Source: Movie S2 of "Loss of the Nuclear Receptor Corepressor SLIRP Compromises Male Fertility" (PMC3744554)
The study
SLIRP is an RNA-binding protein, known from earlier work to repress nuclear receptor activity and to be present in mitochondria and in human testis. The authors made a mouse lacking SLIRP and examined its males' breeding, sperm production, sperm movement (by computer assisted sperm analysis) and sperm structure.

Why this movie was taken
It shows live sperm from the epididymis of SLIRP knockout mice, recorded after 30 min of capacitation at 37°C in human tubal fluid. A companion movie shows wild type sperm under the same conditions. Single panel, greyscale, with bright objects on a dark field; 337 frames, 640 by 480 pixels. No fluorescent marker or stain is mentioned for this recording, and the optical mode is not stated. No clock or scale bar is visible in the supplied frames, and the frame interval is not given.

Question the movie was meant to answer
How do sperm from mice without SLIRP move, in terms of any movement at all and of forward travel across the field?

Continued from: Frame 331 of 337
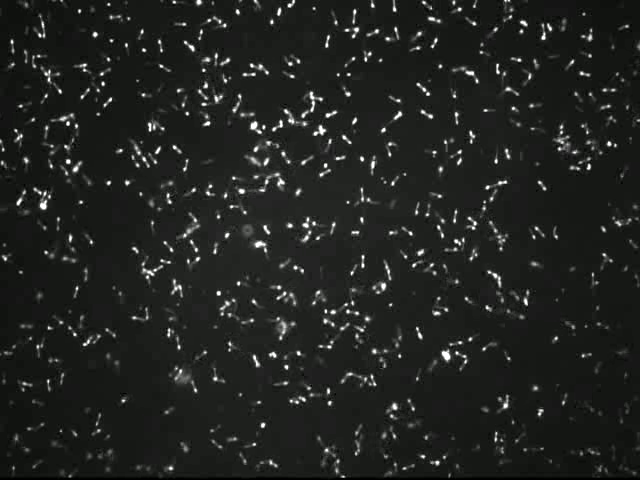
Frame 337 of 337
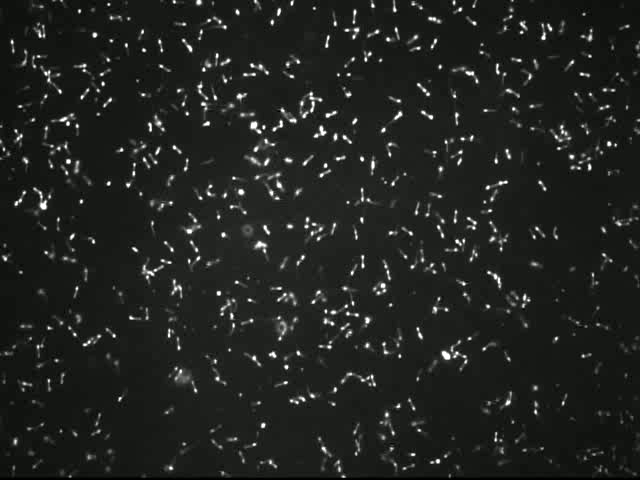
The knockout sperm end as they have behaved throughout, some bending and turning on the spot, some slowly advancing, many not moving. Below the bright clump, one rod swings back and forth while shifting slightly. To the right, a level two-spot cell turns upright around almost the same place. Both fit a dynein-driven beat acting on a partly tethered or weakly propelled cell.

Even in these few frames, other sperm travel. The row beneath the string moves about one head-and-midpiece length farther from the stationary round bright cell and opens into a loose V. The sperm that left its partner by the round body goes on for nearly one length, and the isolated swimmer low in the field covers a little over one. Higher up, cells beside a short chain close it into an oval loop. The round bodies and very bright body stay put, so flow is unlikely.

Taken with earlier frames, loss of SLIRP spares flagellar motility and some sustained, curving progression. Low energy, a tail defect and adhesion remain possible reasons why many cells stay still; only comparison with wild type and structural data could attribute that to SLIRP.

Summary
A sperm swims when ATP-powered dynein slides axonemal microtubules and bends the flagellum; it progresses only if that beat yields net thrust and the head is free. The knockout sperm show the whole range. In frame 1 hundreds are dispersed at all angles. Roughly half of the visible objects then keep their places, while others swim in different directions past them, so the movement is active, not flow. By frames 1-46 several cells each cover about five head-and-midpiece lengths. One sperm leaves the edge of the central group near frame 40 and is still advancing at frame 207, about 23 lengths away. Another goes about 15 lengths between frames 118 and 207, and isolated swimmers low in the field run from about frame 207 to 293 and from about frame 232 to 337. The paths are slow and curved. Swimmers meet still cells, line up or overlap with them, and usually move on (frames 81-145, 139-184, 232-256, 311-337). The arch below the central group never folds: motile cells visit its limb near frame 184 and leave by 207. Frame interval and scale are unknown, so I cannot give true speeds or beat frequencies.

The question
Sperm without SLIRP can move, and some travel forward. In knockout, 54-58% of detected objects stay in place over 48 frames. Followed cells that move gain a median of about one head-and-midpiece length in 14 frames, and the faster ones one in about 8. None that I followed crosses the whole field, but runs over a third or more of its width occur.

In the companion wild-type movie, measured the same way, 46-52% of objects stay in place. About half of the followed cells shift by half a length or more in 12 frames, against about a third in knockout. Shifts of more than a length and a quarter are about three times as common (21% against 6-7%). The knockout sample therefore progresses less: fewer cells make headway, and those that do are somewhat slower. This is one recording per genotype; it assumes equal frame rate and magnification and cannot by itself show that losing SLIRP is the cause.

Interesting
1. Many sperm never visibly move, beside active ones. They could be dead, energy-starved, malformed or stuck. I am confident of the stillness, not its cause, and still cells are common in wild type too. SLIRP stabilises mitochondrial mRNAs, yet one Slirp knockout line lost 50-70% of them without compromised respiration (PMC4527767), so an energy shortage should be tested, not assumed. Viability dye, single-cell ATP and a non-stick chamber, in both genotypes, would separate these.

2. Knockout cells often show two bright ends, while many wild-type cells show one bright head with a faint tail; among still objects, elongated ones make up about 55% and 29%. This might mark a sharp bend, a retained droplet or a defect where midpiece meets principal piece, or only a difference in focus or illumination. I am fairly sure of the difference between these two movies, unsure of its meaning. High-magnification imaging and electron microscopy of that junction would test it.

3. Swimmers repeatedly meet still cells, pair with them and leave (a sperm lies across one from frame 100 and is clear by 139; a pair splits by frame 331). Contacts are therefore weak or brief, though they may slow net progress. I am fairly sure of these encounters, less of any adhesion, because crowding hides details. Diluted sperm, compared before and after capacitation in both genotypes, would help.

